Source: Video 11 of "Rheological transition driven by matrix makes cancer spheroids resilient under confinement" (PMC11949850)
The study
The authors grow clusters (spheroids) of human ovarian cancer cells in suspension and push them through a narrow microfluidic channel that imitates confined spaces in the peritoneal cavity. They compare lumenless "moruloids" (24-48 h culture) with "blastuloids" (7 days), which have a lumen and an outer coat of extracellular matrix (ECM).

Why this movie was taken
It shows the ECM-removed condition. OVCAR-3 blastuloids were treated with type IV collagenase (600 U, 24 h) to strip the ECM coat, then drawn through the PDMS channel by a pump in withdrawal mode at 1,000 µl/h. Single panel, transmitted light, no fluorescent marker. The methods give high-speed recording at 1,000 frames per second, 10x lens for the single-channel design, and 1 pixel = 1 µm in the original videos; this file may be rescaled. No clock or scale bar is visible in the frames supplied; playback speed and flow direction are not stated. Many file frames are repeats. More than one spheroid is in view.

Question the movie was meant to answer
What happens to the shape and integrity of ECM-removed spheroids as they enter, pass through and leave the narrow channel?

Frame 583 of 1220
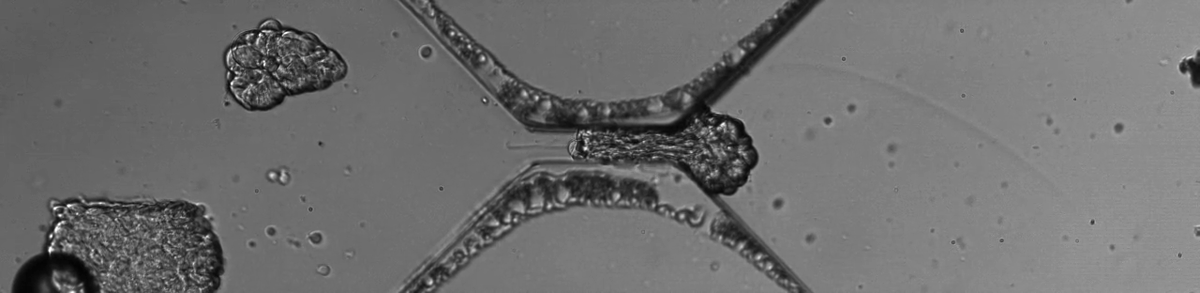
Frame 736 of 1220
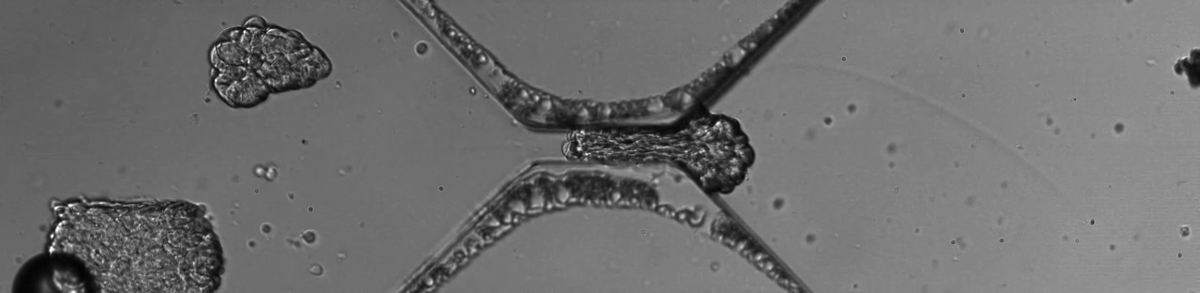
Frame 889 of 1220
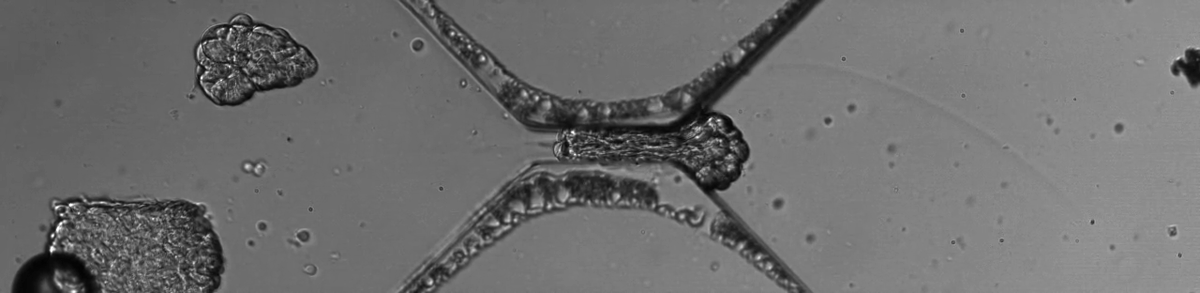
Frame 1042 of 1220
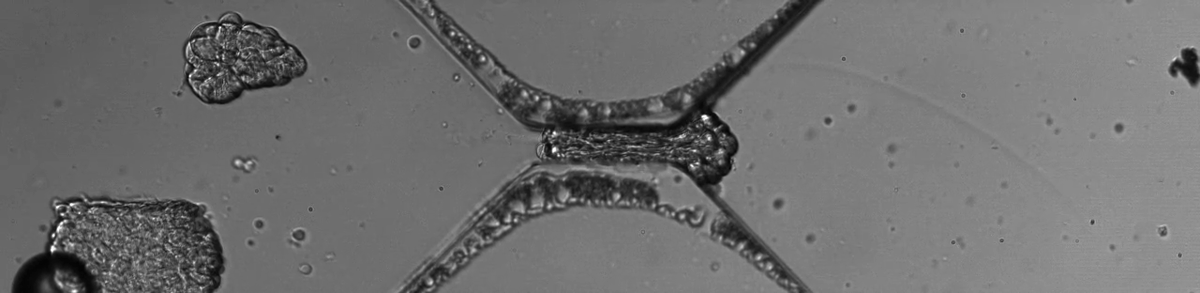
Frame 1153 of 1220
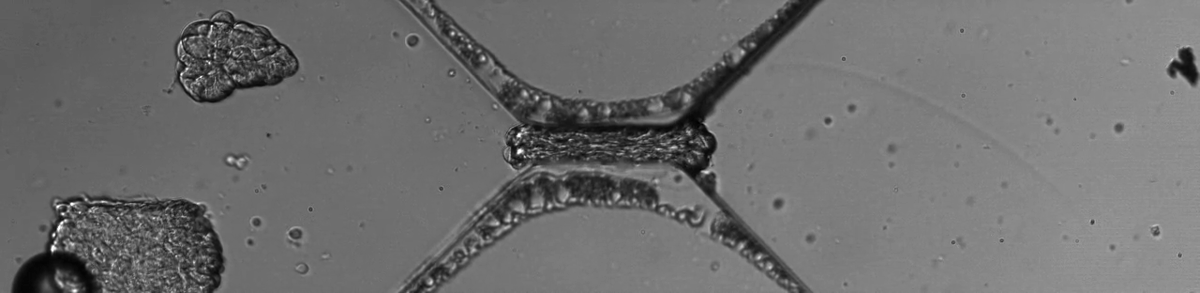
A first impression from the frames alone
Fine strands, then granular debris, leave the leading end in pulses. Seen: a thin thread runs ahead of the tip by 557-592, lengthens to the channel mouth by 627-662 and fades. Further strands and granular material appear around 870-975, and no whole cell leaves. The threads are far thinner than a cell. Inference: the tissue releases viscous material such as digested matrix, extracellular DNA or contents of a ruptured cell, pulled out by leaking fluid. Release in pulses suggests successive small ruptures or intermittent opening of a leak path. Confinement may therefore shed soluble or fibrous cargo even when the cluster stays whole.

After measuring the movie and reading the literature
Squeezed cancer cluster leaks fine streaks of material
While one enzyme-stripped ovarian cancer cluster was stuck in a narrow channel, hair-thin streaks and specks of unknown material appeared at its front end in at least four separate bouts and were carried away by fluid moving faster than the cluster.

What is untested comes first. This is one spheroid in one collagenase movie, unstained and without an enzyme-only control. The cause and the identity of the material, and whether matrix removal matters, cannot be settled here.

The observation itself holds. The spheroid is almost stalled, and up to frame 544 the fluid ahead of its tip is clean. By frame 547 a thin refractile thread leaves the middle of the tip face and runs towards the exit. Its contrast reaches -32 grey levels against a quiet -1.4 +/- 1.0. At least three more thread-bearing bouts follow, from about 760, 871 and 895, with specks among them and a granular clump at 940-1000. Only the first two bouts are cleanly measured, because the tip later reaches the measuring window. The reader's start of 523 is too early, and specks are interleaved with strands rather than only following them.

The motion suggests passive carriage. The one thread front tracked and both specks tracked slow through the widening exit, while the tip creeps at 0.036 px/frame. Fluid therefore moves tens of times faster than the tissue. The front outruns the specks 1.3-1.9 fold at matched positions, perhaps because it lies on the midline, but that is not resolved. A free spheroid downstream serves as a flow meter: it shows no step at any release, though it slows smoothly from 0.111 to 0.070 px/frame over the movie. So global flow pulses do not explain the bouts; opening of a small local path still could.

The source is inferred. Threads emerge from the tip in projection, but in a chamber 75 um deep material from upstream passing above or below the cluster would look similar. Tip images change little at the first release and show internal differences at the next three, which may be alignment error. A ruptured leading cell is not demonstrated.

No thread was found ahead of the 3 testable comparison spheroids, where threads injected at 12% contrast were always recovered; a few flagged frames remain, not all inspected. The patient moruloid does shed specks. Channels and scales differ, so this does not tie threads to matrix removal.

The paper scores damage as cell detachment, raised after ECM removal; the passages, figures and supplements I opened do not mention threads, and several figures were not opened. The nearest opened work shows squeezed tumour cells and clusters shedding compact cytoplasmic fragments (PMC12376581). What remains new is a single case of hair-thin streaks in repeated bouts: real, of a known kind, and modest in interest.

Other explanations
1. Upstream debris or viscous residue passing the plug (about 0.27). For: specks exist upstream; the chamber is 75 um deep, so a path above or below the cluster cannot be seen. Against: emergence near mid-width rather than at side corners, and no entry noticed; entry was not tracked. Not excluded. 2. Intermittent opening of a leak path (about 0.08): no global flow step, but a small local path could open without one. 3. Anchored elastic tether or retraction fibre fed out by flow (about 0.07): the front decelerates like the specks and fades, but a slack tether is not strictly excluded. 4. Optical or compression artefact (below 0.03): about 30 SD for the first thread, continuous motion over dozens of frames, absent before. Fading may be spreading, stretching or defocus; not separated.

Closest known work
Nearest opened: PMC12376581 (passages): tumour cells and clusters shed nucleus-free cytoplasmic fragments (1.2-11.3 um) within seconds at capillary-sized bifurcations, clusters more often than single cells. Same: subcellular material lost under confinement. Differs: compact, membrane-bound, stained fragments from cells and clusters at bifurcations. Left as new: hair-thin streaks in repeated bouts ahead of one plugged spheroid, unidentified. Openings of abstracts only, not opened: PMC6680784 (constrictions lyse cells), PMC13197843 (clusters dissociate at bifurcations), PMC5864000 (shear lowers ovarian cancer cell viability), PMC8358442 (earlier moruloid/blastuloid paper). Seven searches found no paper on pulsed threads ahead of a plugged spheroid; the search covers open titles and abstracts only.

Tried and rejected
A first detector over the full channel height was contaminated by wall material (noise SD 4); replaced with an interior window. Tip position by intensity threshold jumped when threads appeared and gave false bursts of motion; replaced with registered motion, which is smooth. A diffusion constant from thread widening was dropped: time base, focus and stretching unknown. V3 and V4 were opened but are unusable as controls. Claim that the leak is constant: withdrawn, as the flow meter falls 37%. Claim that the tip is unchanged at every release: withdrawn, as 3 of 4 difference images show internal changes.

